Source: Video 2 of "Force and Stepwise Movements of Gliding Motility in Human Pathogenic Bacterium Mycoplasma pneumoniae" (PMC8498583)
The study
The authors use optical tweezers to measure the force of gliding in this small human pathogenic bacterium, which binds sialylated oligosaccharides on surfaces and glides in one direction. They compare two strains, M129 and FH.

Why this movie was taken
It is an example force measurement in the FH strain; a matching movie shows M129. Cells were biotinylated and placed in a glass tunnel chamber coated with horse serum and albumin, at 37°C in buffer with glucose. An avidin-coated polystyrene bead was held by a focused laser and attached to the back end of a gliding cell. Bead displacement from the trap center times trap stiffness gives force. Single panel, grayscale light microscopy, no fluorescent marker; the bead appears as a dark ring with a white center. The cell is small and may be hard to see. Recorded at 30 frames per second; video plays at 5× speed. No clock or scale bar; the trap center is not marked, and frame spacing in this file is not stated.

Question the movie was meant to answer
Does the bead's position change over time while it is attached to the cell and held by the trap, and if so in what direction, how far and with what time course?

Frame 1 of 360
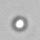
Mycoplasma pneumoniae is a wall-less bacterium that glides with an attachment organelle, a protrusion at its leading pole. Earlier work shows that the P1 adhesin and its partner P40/P90 cluster on this organelle and bind sialylated oligosaccharides, here supplied by serum glycoproteins coating the glass. A protein core inside the organelle probably transmits movements to these adhesins, so that they catch, pull and release in repeated cycles. Glucose in the buffer feeds glycolysis, the cell's main source of ATP, though how that energy drives gliding is not settled.

The biotinylated cell is meant to tow an avidin-coated bead from its rear while the laser pulls back like a spring. As the cell advances, the load on its adhesins should grow with the bead's distance from the trap center, and the cell should slow and stall when the load matches its maximum force.

At this moment the bead is a single, nearly symmetric ring with a white center, and I cannot make out the cell beside it. Attachment is therefore taken from the experimental description. With no earlier position and no marked trap center, this frame shows neither gliding direction nor force; it serves as the reference for later displacement.

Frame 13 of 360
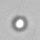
The cell has probably begun to tow the bead: the bead's center already creeps in one direction, by about 1% of the ring's outer diameter. That is too little to see between neighbouring frames, but the shift keeps one sign and stands several times above the bead's frame-to-frame scatter. If the bead started near the trap center, the load on the P1–P40/P90 adhesins is therefore starting to rise.

In other work, unloaded *M. pneumoniae* glides at about 0.5 µm per second [PMC13104615]. If playback is 30 frames per second at 5×, about two seconds have passed, so an unhindered cell would have gone much farther than this small fraction of a bead. The cell is probably slowed by the trap, or part of its advance is taken up by its soft, wall-less body and the biotin–avidin link.

The direction alone does not prove towing, because slow drift of the stage or trap could look the same at this stage, and the cell itself cannot yet be made out.

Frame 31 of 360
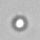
The cell keeps pulling the bead in the same direction, now about 2% of the ring's diameter from its starting position. Both the white center and the dark ring move together, so the bead itself is being displaced. A freely fluctuating bead in the trap should drift back; this one does not, which favours towing by the P1–P40/P90 adhesins over thermal motion.

A very faint pale patch has also begun to show just outside the ring, on the side toward which the bead moves. It may be part of the cell emerging ahead of the bead, as expected if the bead sits at the rear, although at this contrast the bead's own halo could contribute.

The bead has advanced at a nearly constant rate so far. If the trap pulls back like a spring, the load is growing but has not yet slowed the cell detectably; soft stretching of the cell body and the bead link may take up part of each advance.

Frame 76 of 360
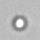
The cell has carried the bead farther, to about 3.5% of the ring's diameter from its start, always in the same direction. The advance is steady but takes place at roughly half the earlier rate. This is what a cell pulling on a spring should do: as the bead leaves the trap center, the load on the P1–P40/P90 adhesins rises and each catch–pull–release cycle probably moves the cell less, or takes longer.

The faint pale patch remains on the side toward which the bead moves, which fits a cell ahead of its bead. The bead's ring and white center keep nearly the same look, so a change of focus does not explain the displacement.

If playback is 30 frames per second at 5×, about 12 seconds have passed. Gliding at the unloaded speeds known from other work would have covered several micrometres, so the cell is being held far below its free speed. A paused cell or a bead without a productive pull would not give this sustained one-way movement; slow drift of the stage or trap still could.

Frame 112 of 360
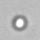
The cell still advances against the trap, but more slowly: the bead reaches about 4.4% of the ring's diameter from its start. Most of the gain comes in a short quicker advance early in the interval, nearly 1% of the ring within about a second if playback is 30 frames per second at 5×, part of which is then given back. At the same time the bead moves aside by less than half a percent. The cell may have taken a larger step or turned slightly, or the bead may have shifted on its link; one such event cannot separate these.

The continuing loss of speed fits a rising load on the P1–P40/P90 adhesins as the bead is drawn away from the trap center. The cell has not stalled, because the bead still ends the interval farther forward than it began.

The ring and white center look nearly the same, so there is no clear sign of the bead being lifted or pulled down toward the glass. A later sudden return toward the start would show that the bead had been under load.

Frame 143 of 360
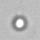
The cell is nearly held: the bead creeps forward only slightly, to almost 5% of the ring's diameter from its start, slower than in any earlier interval. Then the system gives way. Between the last two frames the bead jumps backward by about 1.5% of the ring's diameter, undoing roughly a third of all the progress made so far, and also moves slightly sideways.

A sudden return like this shows that the bead had probably been under tension and that something holding it let go, but only partly, because the bead does not go back to its starting position. Some P1–P40/P90 adhesins may have lost their grip on the sialylated surface while others held, the bead may have rolled or slipped on its biotin–avidin contacts, or the stretched, wall-less cell body may have yielded. In the related *M. mobile*, bound cells resist backward pulling more strongly than forward pulling [PMC4937208], a property that would help limit such a slip if it is shared here.

A jolt to the trap or stage cannot be excluded from a single event. Complete detachment or a fully broken link is unlikely, since the bead keeps most of its displacement.

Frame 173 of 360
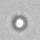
The cell keeps hold of the bead after the slip and starts pulling it forward again. The bead stays at its set-back position rather than springing back at once, so the slip was a lasting change and not a flicker; it then gains about half a percent of the ring's diameter or a little more. The renewed advance looks somewhat faster than just before the slip, as expected if the slip relieved part of the load on the P1–P40/P90 adhesins, though the difference is near the limit of measurement.

The pale patch ahead of the bead is clearly brighter than before and points away from the ring. This change came with the slip, and the patch did not move back with the bead. If the patch is the cell, as is likely, its front kept its grip while the bead fell back relative to it, which favours a change at the bead contact or in the rear of the cell over the whole cell sliding backward. A tilt of the cell could also alter its contrast.

The bead's own ring looks almost unchanged, so a loss of focus is not a good explanation. About 29 seconds have passed if playback is 30 frames per second at 5×.

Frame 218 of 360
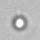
The cell tows the bead slowly forward again and has nearly regained the ground lost in the slip: by the end of the interval the bead lies about 4.5% of the ring's diameter from its start. Most of the gain comes in the second half. The P1–P40/P90 adhesins can therefore rebuild the load after a partial release, so the slip did not leave the cell or its link disabled.

The pale patch on the side of the pull becomes a little clearer. A local patch that persists on the side toward which the bead moves is more likely the cell than the even halo of a bead, and it suits a cell gliding with the bead at its rear.

Recovering the loss has taken most of the time since the slip, about 12 seconds if playback is 30 frames per second at 5×. Such slow progress, a tiny fraction of a bead diameter per second, fits a cell working against a heavy load. No second slip of comparable size is visible.

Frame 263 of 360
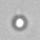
The cell passes its earlier farthest point and draws the bead to about 5% of the ring's diameter from its start. The gain in this interval is small, well under 1% of the ring, but it continues in the same direction as before. If the trap spring is unchanged, the adhesins are now bearing a larger load than just before the slip, and this time the bead does not recoil.

The pale patch, probably the cell, lengthens slightly away from the bead. Its front appears to edge ahead a little more than the bead does, which could mean that the wall-less body is being stretched between adhesins at the front and the trapped bead at the rear. The patch also grows brighter, which by itself makes a faint tip easier to see, so the stretching is only suggested.

About 44 seconds have passed if playback is 30 frames per second at 5×. The cell is neither paused nor fully stalled over this interval; it advances very slowly.

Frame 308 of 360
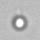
The cell has almost stopped gaining ground: the bead ends the interval about where it began, near 5% of the ring's diameter from its start. In between it moves forward and back by a few tenths of a percent, more slowly than the frame-to-frame flicker. After the earlier steady gains, this is the first long stretch without net advance, and it fits a cell near stall, with P1–P40/P90 adhesins pulling and releasing while the trap cancels their progress.

The bead does not fall back toward its start as it did in the slip, so the cell holds its load. A pause with the adhesins simply remaining bound would look the same, because an attached but inactive cell can also hold a bead away from the trap center.

The pale patch, probably the cell, stays on the pulling side and tapers away from the bead, which suits a narrow *M. pneumoniae* cell. It looks weaker early in the interval and longer at the end, so its apparent length varies somewhat. About 51 seconds have passed if playback is 30 frames per second at 5×.

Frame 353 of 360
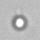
The cell holds the bead near its farthest point, with a small loss and recovery. The bead first lies slightly back, by about a third of a percent of the ring's diameter, then moves forward again near the end to about 5.5% from its start. These shifts are far smaller than the earlier slip. They could come from adhesins letting go and rebinding under a load close to the most the cell can bear, or from slow wandering of the trap or stage.

The pale patch, probably the cell, stays against the same side of the bead and is now at its clearest. Its momentary tilts do not add up to a lasting turn.

Nearly a minute has passed if playback is 30 frames per second at 5×. Net gain over this interval is so small that the cell is probably near stall, but the late recovery means a very slow advance has not been ruled out. A bound cell that had simply stopped pulling would also keep the bead displaced, though it would not readily explain the recovery.

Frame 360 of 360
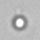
The cell ends the movie holding the bead about 6% of the ring's diameter from its start, displaced toward the pale patch that is probably the cell. Over this last short interval, about a second if playback is 30 frames per second at 5×, the bead neither advances measurably nor recoils, so the load on the P1–P40/P90 adhesins has probably stayed constant.

The bead's retained displacement shows that the link between bead, cell and glass is still intact. If the trap is still pulling, enough adhesins must remain bound to the sialylated surface to balance it. The patch's small changes in shape come and go.

This ending fits a cell near stall after a long, slowing pull, but the interval is too short to show whether the last creep has stopped. Without the scale, trap center and stiffness, the final force cannot be read from these frames.

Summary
*Mycoplasma pneumoniae* probably glides by repeated binding, pulling and release of P1–P40/P90 adhesins on sialylated glycoproteins, as known from other work. Here the cell should tow a bead from its rear while the trap pulls back increasingly hard.

The bead moves slowly toward a pale patch, probably the cell, and its advance slows as it goes. Relative to its starting position, it has moved about 2% of the ring's outer diameter by frame 31 (about 5 s, assuming 30 frames per second playback at 5×), 3.5% by frame 76 (12 s) and nearly 5% by frame 142 (24 s). Between frames 142 and 143 it jumps back by about 1.5% of the ring's diameter, roughly a third of its progress, and slightly sideways. It then advances again, regains its earlier farthest point near frame 223 (37 s), goes on to about 5% by frame 263 (44 s), and ends near 6%. From about frame 263 onward there is little net gain. The pale patch is barely visible at first, appears faintly by about frame 31, brightens abruptly at the backward jump, and lengthens afterward. This fits a cell that slows under rising load, slips once, pulls again and approaches stall.

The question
Largely answered for direction and time course. The bead's position changes mainly along one axis, toward the probable cell, by about 6% of the ring's outer diameter over the whole movie; sideways changes stay near 1%. The speed falls to less than a fifth of its initial value before the slip, recovers somewhat just after it, and is close to zero over the last quarter, with small losses and gains of about half a percent. The M129 example in the matching movie moves about as far in the same units, but much faster at first, and then levels off without a comparable backward jump. The distance in nanometres and the force remain unknown, because scale, trap center and stiffness are missing. Stage or trap drift could contribute to the slow creep, although the pale patch and the bead move relative to each other, which drift of the whole image cannot produce.

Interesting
1. The bead jumps back once under load, but the probable cell front does not go back with it. This may be a slip or roll of the bead on its biotin–avidin contacts, or a yielding of the soft rear of the cell, more than the whole cell sliding backward. Confidence is high that the jump occurred, low in its cause, and a jolt to the trap cannot be excluded. Labelling the membrane and attachment organelle while tracking the bead would separate these; many traces would show whether slips become commoner at high load.

2. The bead's advance slows as it is displaced, and looks somewhat faster again after the slip lowers the load. Adhesin stepping may depend on force and not simply on time. I am confident in the slowing and only moderately in its cause, because the speed-up is near the limit of measurement. Tracking at several trap stiffnesses would test this, and adding free sialyllactose to weaken binding would show how many bound adhesins are needed to hold the load.

3. The probable cell front advances more than the bead in the second half: its edge moves out by about 5% of the ring's diameter while the bead gains about 2%. The wall-less body may stretch between front and rear. Confidence is low, because the patch also brightens and tilts slightly; a labelled membrane would test it.

